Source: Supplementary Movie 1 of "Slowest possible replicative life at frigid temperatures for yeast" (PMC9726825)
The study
The authors keep budding yeast (Saccharomyces cerevisiae, laboratory strain W303) in liquid minimal medium at temperatures close to freezing and follow individual cells under a microscope for weeks, to learn how cells live at such temperatures and what sets their pace of life.

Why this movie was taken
It is one of the example time-lapses behind the single-cell scoring, in which each cell's size and fate were recorded at 5 °C. The cell comes from a high-density culture (initially about 6,250 cells per ml) held at 5 °C for 14 days before imaging began. The strain is not restated for this movie but is probably the wild type. It is a single panel in greyscale, apparently brightfield, with no fluorescent marker visible in the frames supplied. Cells sit on a concanavalin A-coated glass bottom and the plate was kept on ice during transport and imaging. Images were taken about once a day; the printed clock runs from Day 14 to Day 30, counted from the start of incubation, in 14 frames, so some days are missing. Scale bar 3 µm.

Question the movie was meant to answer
What happens to the size and appearance of an individual yeast cell over about two weeks at 5 °C?

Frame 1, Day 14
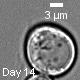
This is a single budding yeast cell: a stiff glucan-chitin wall around a plasma membrane, holding turgor, with cytoplasm, nucleus and an acidic vacuole inside. In warm medium such a cell grows by making protein and inserting new wall, commits to division at Start in G1, and buds within a couple of hours. Near freezing, enzymes, ribosomes and membrane transport all slow, and from other work reactive oxygen species can add damage. The experiment asks whether growth, division and survival slow together or come apart over days.

After 14 days at 5 °C the cell is intact, with a sharp, continuous refractile edge, which suggests that its wall and membrane still hold but does not prove it can divide. It is already about 11 µm across, roughly twice a typical haploid laboratory yeast, so it has probably kept accumulating volume without dividing in step, though its starting size and ploidy are unknown. A smooth, rounded region filling much of one side is probably an enlarged vacuole, crowding granular cytoplasm toward the other side; the small dense and bright bodies could be lipid droplets or other inclusions. A second cell touches its lower edge; whether it is a bud, an attached daughter or simply a neighbour cannot be told from one frame.

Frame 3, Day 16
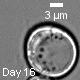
The cell is still expanding without visibly budding. Its diameter rises from about 11.0 µm on Day 14 through Day 15 to about 11.4 µm, roughly a tenth more volume in two days if it is near-spherical. The step is small, but the inner fringe, the wall edge and the outer fringe all move outward by a similar amount at similar focus, so slow growth is the likely reading. The unbroken outline shows that the wall is still holding its turgor; it does not show that wall synthesis is keeping pace with the expansion.

Inside, the smooth compartment now reads as one large, rounded vacuole, with granular cytoplasm pressed into a crescent along one side and dense bodies lining the vacuole's border. Vacuole fusion or water and solute uptake could produce this, and much of the gain may therefore be vacuolar rather than new cytoplasm; a shifted focal plane could contribute. The inclusions change arrangement each day, so the interior is probably still fluid and not locked in place by cold, although passive diffusion alone could move them.

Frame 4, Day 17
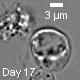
The cell has almost certainly burst and died between these daily images; the study itself describes this cell as bursting on Day 17. Its outline falls from about 11.4 to between 9 and 10 µm across, a loss of roughly 40 to 50% of the volume if near-spherical. Granular material, absent at Day 16, now lies within about 2 µm of its shoulder and is most likely expelled cytoplasm and organelles; a faint strand also runs beside the cell's nearby flank. Losing turgor would let the stretched wall recoil, leaving a shrunken shell. Part of the wall is now a thin, weakly refractile line, consistent with lost contents though focus contributes, while clumped remnants cross the interior where the large vacuole had been smooth.

The most economical explanation is that osmotic pressure exceeded what the wall could bear, because cold-slowed synthesis and repair did not keep pace with expansion; oxidative damage may have contributed. The frames show the collapse, not its cause. Debris drifting in from another burst cell, or plain osmotic shrinkage, could explain parts of this but not all of it together. No breach is visible, and the rupture itself fell between images.

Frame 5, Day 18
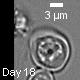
The burst cell's remaining contents have drawn together inside the wall, as expected of a dead protoplast that can no longer hold turgor. Granular material now forms a rounded body about 6 to 7 µm across, with a clear boundary and a gap separating it from the wall on most sides. On Day 17 remnants stretched across the interior, so the contents were still rearranging over this day. The wall itself keeps nearly the same size, about 9 to 10 µm, and shows no breach at this resolution, so cross-linked glucan and chitin still hold the shell's shape without needing live cytoplasm. Its stronger contrast than on Day 17 is probably focus and not renewed turgor, because its size has not recovered.

Reversible plasmolysis could also pull the membrane inward, but the abrupt shrinkage, the granular mass that appeared with it and the lack of visible recovery favour death. That mass persists beside the cell, so it is attached or settled there; it most likely came from this cell, though the release was not seen.

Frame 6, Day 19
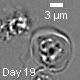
The cell has become an inert remnant, with no sign of recovery. Its wall stays about 9 to 10 µm across, while the contents remain a shrunken clump of about 5 to 6 µm. The central dense body, a smaller one beside it and the bright lumps around them keep nearly the same relative positions as on Day 18. Before the collapse the inclusions rearranged daily, and in a companion movie of a cell that goes on growing at 5 °C they never settle into a fixed pattern. This fixity therefore suggests collapsed, coagulated cytoplasm no longer stirred by metabolism, although one interval is a short test. The clump's boundary is less distinct, but the wall's contrast changed too, so focus can explain that.

The outside mass looks larger only because part of it lay beyond the imaged area on Day 18. It spans at least 6 µm and lies close to the cell's shoulder, with a very faint strand beside the neighbouring flank. Its position and its first appearance on the day of collapse fit expelled cytoplasm best; remains of another cell that drifted in are a weaker alternative.

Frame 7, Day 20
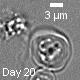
The cell shows no growth, budding or recovery. Its wall stays about 9.6 µm across, and the central dense body, its smaller neighbour and the bright lumps hold the same pattern for a second daily interval. That points to contents set into a solid-like clump, most likely coagulated cytoplasm.

Fixity alone does not prove death: energy-depleted yeast acidify and their living cytoplasm also turns solid-like (PMC4850707). The Day 17 collapse tips the balance firmly toward death, though without a viability dye it remains an inference from form. A faint contour now lies between the clump and the wall; it could be the retracted membrane or an optical fringe.

The mass outside keeps its main lumps in nearly the same arrangement, so it is a cohesive cluster and not freely dispersing material. The cell below still shows the rounded wall of its own that was clear where the two touch on Day 18, which fits a separate neighbour or a completed daughter better than a growing bud.

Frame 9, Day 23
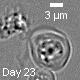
The cell stays an inert remnant for three more days, with no growth, budding or return of turgor. Its wall remains about 10 µm across, and the central dense body and its surrounding lumps keep their broad layout. The smaller dense spots look different from Day 20, but the wall's light-dark contrast has also reversed, so focus probably explains that better than renewed movement inside.

A curved contour now closely borders much of the clump, about 6 µm across. This suggests that a membrane or dense cortical layer still encloses the collapsed contents. An enclosing layer need not be a working barrier, however, so it does not show that the cell is alive.

The mass outside has changed its fine pattern but has not dispersed, as expected of sticky, aggregated cytoplasm at 5 °C. A smooth fringe along its lower side could be the edge of the aggregate or of another cell's remains; it came into view as focus shifted, so it does not decide between them.

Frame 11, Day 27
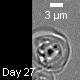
The cell remains a stable remnant, with no growth, budding or regained turgor over four more days. Its wall still measured about 10 µm across on Day 26, and the part still in view on Day 27 follows the same curve, though one flank now lies outside the imaged area. The central dense body and the bright lumps around it keep the broad layout seen since Day 18. The smaller spots that changed contrast are better explained by focus than by renewed mixing.

The clump has not visibly dissolved either. In other work, proteases released from a dying yeast's vacuole can digest its contents; here 5 °C probably slows such digestion, and coagulated protein may resist it. Persistence alone therefore says little about viability.

The outside mass was still in place on Day 26, with its main lumps arranged as on Day 23, and only then fell beyond the imaged area. It too behaves as a set aggregate that neither disperses nor is digested on this timescale.

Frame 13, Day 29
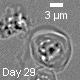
The cell remains the same collapsed remnant, with no growth, budding or return of turgor through Day 29. Its whole wall is in view again, continuous and still about 9.5 to 10 µm across, so the flank hidden on Day 27 had not visibly torn or caved in. The central dense body, its smaller neighbour and the surrounding bright lumps keep their layout through Days 27, 28 and 29. Contents this fixed probably form a coagulated or gel-like solid that neither metabolism nor diffusion is visibly rearranging, and the persisting wall needs no live cytoplasm to hold its shape. Deep dormancy could also fix the interior, but it would not readily explain the Day 17 collapse.

The outside mass is also still there, so its absence on Day 27 was only framing, and it holds its Day 26 pattern. It still sits against the cell's shoulder, with the same very faint strand beside the flank. That association, kept for twelve days, fits spilled contents stuck in place, though it cannot exclude another cell's remains.

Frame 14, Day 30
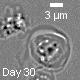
The cell ends the record as the same collapsed remnant, with no growth, budding or regained turgor. Its wall is still continuous and about 9.5 µm across. The central dense body, its smaller neighbour and the bright lumps hold the layout seen since Day 18, and small differences in their brightness fit focus better than movement. The outside mass also keeps its pattern.

Over 16 days, the cell grew slightly without dividing, burst between Days 16 and 17 with the loss of roughly 40 to 50% of its volume, drew its contents together by Day 18, then stayed fixed for twelve days. That favours a sudden mechanical or osmotic failure of an already enlarged cell over gradual wasting. Growth slowed by cold had probably outlasted the ability to divide or to keep the wall and membrane secure, with oxidative damage a possible contributor. Size alone was probably not the trigger: in a companion movie another undivided cell enlarges from about 9 to at least 12 µm by Day 30 without collapsing. The study presents bursting as the typical way cells die at 5 °C and below, but one cell cannot show how often it happens or why.

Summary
A budding yeast cell keeps its size through turgor pushing against a glucan-chitin wall, while synthesis and repair let that wall expand safely. At 5 °C all of these processes slow, and they may not slow equally. At Day 14 this cell is intact but already about 11.0 µm across, with a probable large vacuole. By Day 16 it had grown slightly, to about 11.4 µm, without budding. Between Days 16 and 17 it shrank abruptly to between 9 and 10 µm, losing roughly 40 to 50% of its volume if near-spherical; granular material appeared beside it, and the smooth vacuolar region gave way to clumped remnants. By Day 18 the contents had drawn into a body separated from the wall. From then to Day 30 the wall stayed near 9.5 to 10 µm and the main dense and bright inclusions kept their layout, with no visible growth or recovery. Bursting and death, then solidified contents in a self-supporting wall, is the best reading and matches the study's own description. The rupture itself fell between images.

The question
This cell stayed large and unbudded, grew slightly for a few days, then burst and did not recover for the rest of the two weeks. Days 14 to 16 show the intact, growing cell; Day 17 shows the loss of volume and internal order; Days 18 to 30 show the stable remnant. A companion movie of a cell that keeps growing makes a useful contrast: its inclusions rearrange between images throughout, while here they are nearly fixed after Day 18. The movie answers clearly for appearance and for the timing of collapse, to within about a day. It answers less fully for growth, because the gain is only about 3 to 4% in diameter and the first 14 days are missing. The study calls bursting the typical death at these temperatures, but this one cell cannot show its frequency or its cause.

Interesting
1. The wall shortened by about 15% in diameter and then held. It may have been elastically stretched by turgor, while the still-large relaxed shell suggests earlier permanent growth or a naturally large cell. Confidence is moderate, because the edge is judged at different focus before and after. Osmotically collapsing intact, similarly sized cells and measuring their recoil would test this.

2. The cell burst at about 11.4 µm, yet another undivided cell in a companion movie grew from about 9 to at least 12 µm by Day 30 without collapsing. Bursting may depend on wall strength or accumulated damage more than on size. Confidence is moderate that size alone is not decisive and low for the alternative. Recording size at bursting across many cells, with and without osmotic support such as sorbitol, would test this.

3. The large vacuole vanished around the collapse, so vacuolar rupture may have triggered death or merely followed it. Confidence is low, because the order fell between images. Hourly imaging of a vacuolar-membrane marker with propidium iodide would resolve it.

